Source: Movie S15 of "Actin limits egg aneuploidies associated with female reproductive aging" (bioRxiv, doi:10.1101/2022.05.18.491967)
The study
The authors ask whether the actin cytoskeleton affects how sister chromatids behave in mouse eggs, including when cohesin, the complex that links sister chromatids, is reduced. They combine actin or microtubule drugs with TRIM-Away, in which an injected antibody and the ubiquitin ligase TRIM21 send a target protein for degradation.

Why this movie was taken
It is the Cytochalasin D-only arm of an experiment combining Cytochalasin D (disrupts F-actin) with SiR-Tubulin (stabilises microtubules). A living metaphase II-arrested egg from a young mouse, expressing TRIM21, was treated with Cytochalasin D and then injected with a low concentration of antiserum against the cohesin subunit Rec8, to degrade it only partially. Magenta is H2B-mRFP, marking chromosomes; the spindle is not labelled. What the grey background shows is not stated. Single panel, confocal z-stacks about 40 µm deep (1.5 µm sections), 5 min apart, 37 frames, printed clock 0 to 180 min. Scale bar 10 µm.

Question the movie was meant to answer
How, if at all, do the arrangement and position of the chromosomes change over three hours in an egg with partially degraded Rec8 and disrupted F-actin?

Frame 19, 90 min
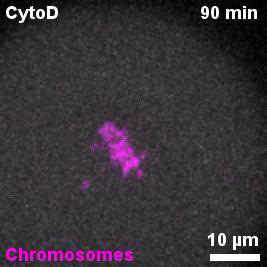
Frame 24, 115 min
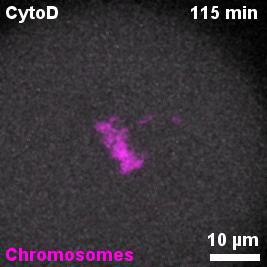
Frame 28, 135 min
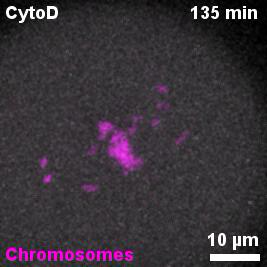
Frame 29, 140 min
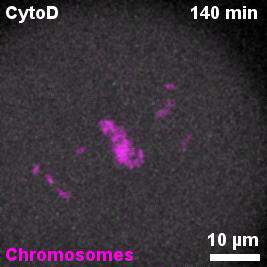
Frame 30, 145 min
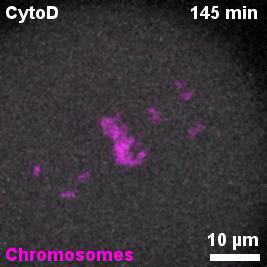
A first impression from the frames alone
Escaped bodies may run back to the plate as fast as they left, shortly before the surge. Seen: on one side a body about 16 µm out at 105 min is replaced by one about 7 µm out at 110 min, and none is there at 115 min. On the other side two free bodies at 120 min are gone at 125 min, when small bodies lie close to the fraying plate end. Inference: if these are the same bodies, return speeds were over 1 µm/min and perhaps nearly 2 µm/min, so the plate regained strays just before it shed about ten. Established: single kinetochores can detach, reattach to the other pole, or be carried to the equator by plus-end motors. That would make escape a two-way exchange, not a one-way loss.

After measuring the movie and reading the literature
Some escaped chromatids appear to return to plate
In one mouse egg with weakened chromosome glue and no actin filaments, three of five early strays appear to go back to the chromosome plate within about 10 minutes, a return the authors had already counted as 'realignment' in such eggs.

The tests that would settle this, 3D positions, denser sampling and marking of single chromatids, cannot be run on a flattened movie taken every 5 min. The one proxy available, plate signal, came out against the key event: at 110→115 min the plate lost signal when it should have gained one chromatid, although the noise is about one chromatid.

In metaphase II eggs sister chromatids are held by centromeric cohesin. With Rec8 partly degraded, some pairs split and chromatids run poleward. Do strays come back? In this Cytochalasin D egg, 3 of 5 early strays appear to. One leaves the lower left of the plate after 80 min, moves out at 0.5-0.8 µm/min, halts 16 µm away at 100-105 min, is found 7 µm away at 110 min near its outward track, and is gone at 115 min. The inward step is 1.76 µm/min. It is the only far body on that side, its brightness is similar, and the egg did not shift. A pair on opposite sides, plausibly sisters, leaves at 35-40 min and is gone by 55 min, while plate signal rises. The two right bodies at 120 min were within about 6 µm at 125 min but were probably not absorbed: bodies stand further out at 130 min. Of about ten later strays I saw none complete a return.

Out-and-back movement also appears in S6, S7 and S14, not evidently in S8. The early cycle shows that return is not tied to the surge.

Loss from the imaged depth plus a newly freed chromatid is the main rival, less likely because stacks are about 40 µm deep. Positions are seen; identity and merging are inferred; cause is untested, since neither spindle nor kinetochores are labelled.

The finding is mostly in the source. Fig. 2f counts realigned chromatids, ~62% in DMSO and ~31% in Cytochalasin D, and Fig. S4a shows repeated separation and realignment. The published version states that some chromatids cycle between opposite sides after F-actin loss, citing a movie S15. Unpaired meiotic chromosomes travelling quickly between poles are known from aged mouse oocytes in meiosis I, and attachment-detachment cycles of single chromatids from flies.

What I did not find is return speed; the Methods measure displacement away from the equator. Inward steps with and without F-actin overlap in four eggs. That is too few to say actin spares the motion; it only suggests splitting the authors' 3D tracks by direction.

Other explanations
(1) The 105-min body left the imaged depth and another chromatid left the plate: about 0.13. For: 9 µm in one frame; another body near the left of the plate at 90-100 min; no plate gain at 115 min. Against: stack ~40 µm deep, stray still for 5 min, needs a coincident loss and appearance.
(2) Spindle tilt shortening the projected distance: about 0.05 left, 0.2 right. Against: right body stayed at 12-14 µm from 105 to 120 min while the left fell to zero; plate and egg steady. For: depth cannot be measured in this movie.
(3) Bleaching, focus or display artefact: under 0.02; background steady and other bodies visible in the same frames.
(4) Return linked causally to the surge: 0.05; the 45-55 min return was followed by 25 quiet minutes.

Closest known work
Nearest: PMC9858517 (opened by passage; published version of the source): same system, return counted under Cytochalasin D and cycling noted. Left as new: only the return speed, which I did not find reported, and this particular event.
PMC4507009 (opened by passage; aged mouse oocytes, meiosis I): kinetochores of separated units oscillate independently between the poles; onset defined by anti-poleward motion and a displacement over 10 µm within 15 min. Differs: meiosis I univalents, no actin drug.
PMC6168270 (opened by passage; fly embryos): isolated chromatids undergo cycles of attachment and detachment driven by error correction, citing Oliveira 2010 and Mirkovic 2015 (not opened). Differs: mitosis.
PMC12618256 (opened by passage): REC8 degradation with Cytochalasin D; scattering volume and single-chromatid counts; no return found in those passages.

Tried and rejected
Intensity conservation as proof of the 110→115 merge: came out against (plate -5.4k), though within about two residual SD. Surge-linked timing: rejected by the return at 45-55 min. Automated inward/outward statistics across movies: not done, since linking is ambiguous with many free bodies. The first multi-movie script failed after S7 and was fixed. S6 segmentation also picked up overlay text, ignored. Searches found no direct report of single-chromatid return speed in metaphase II eggs.

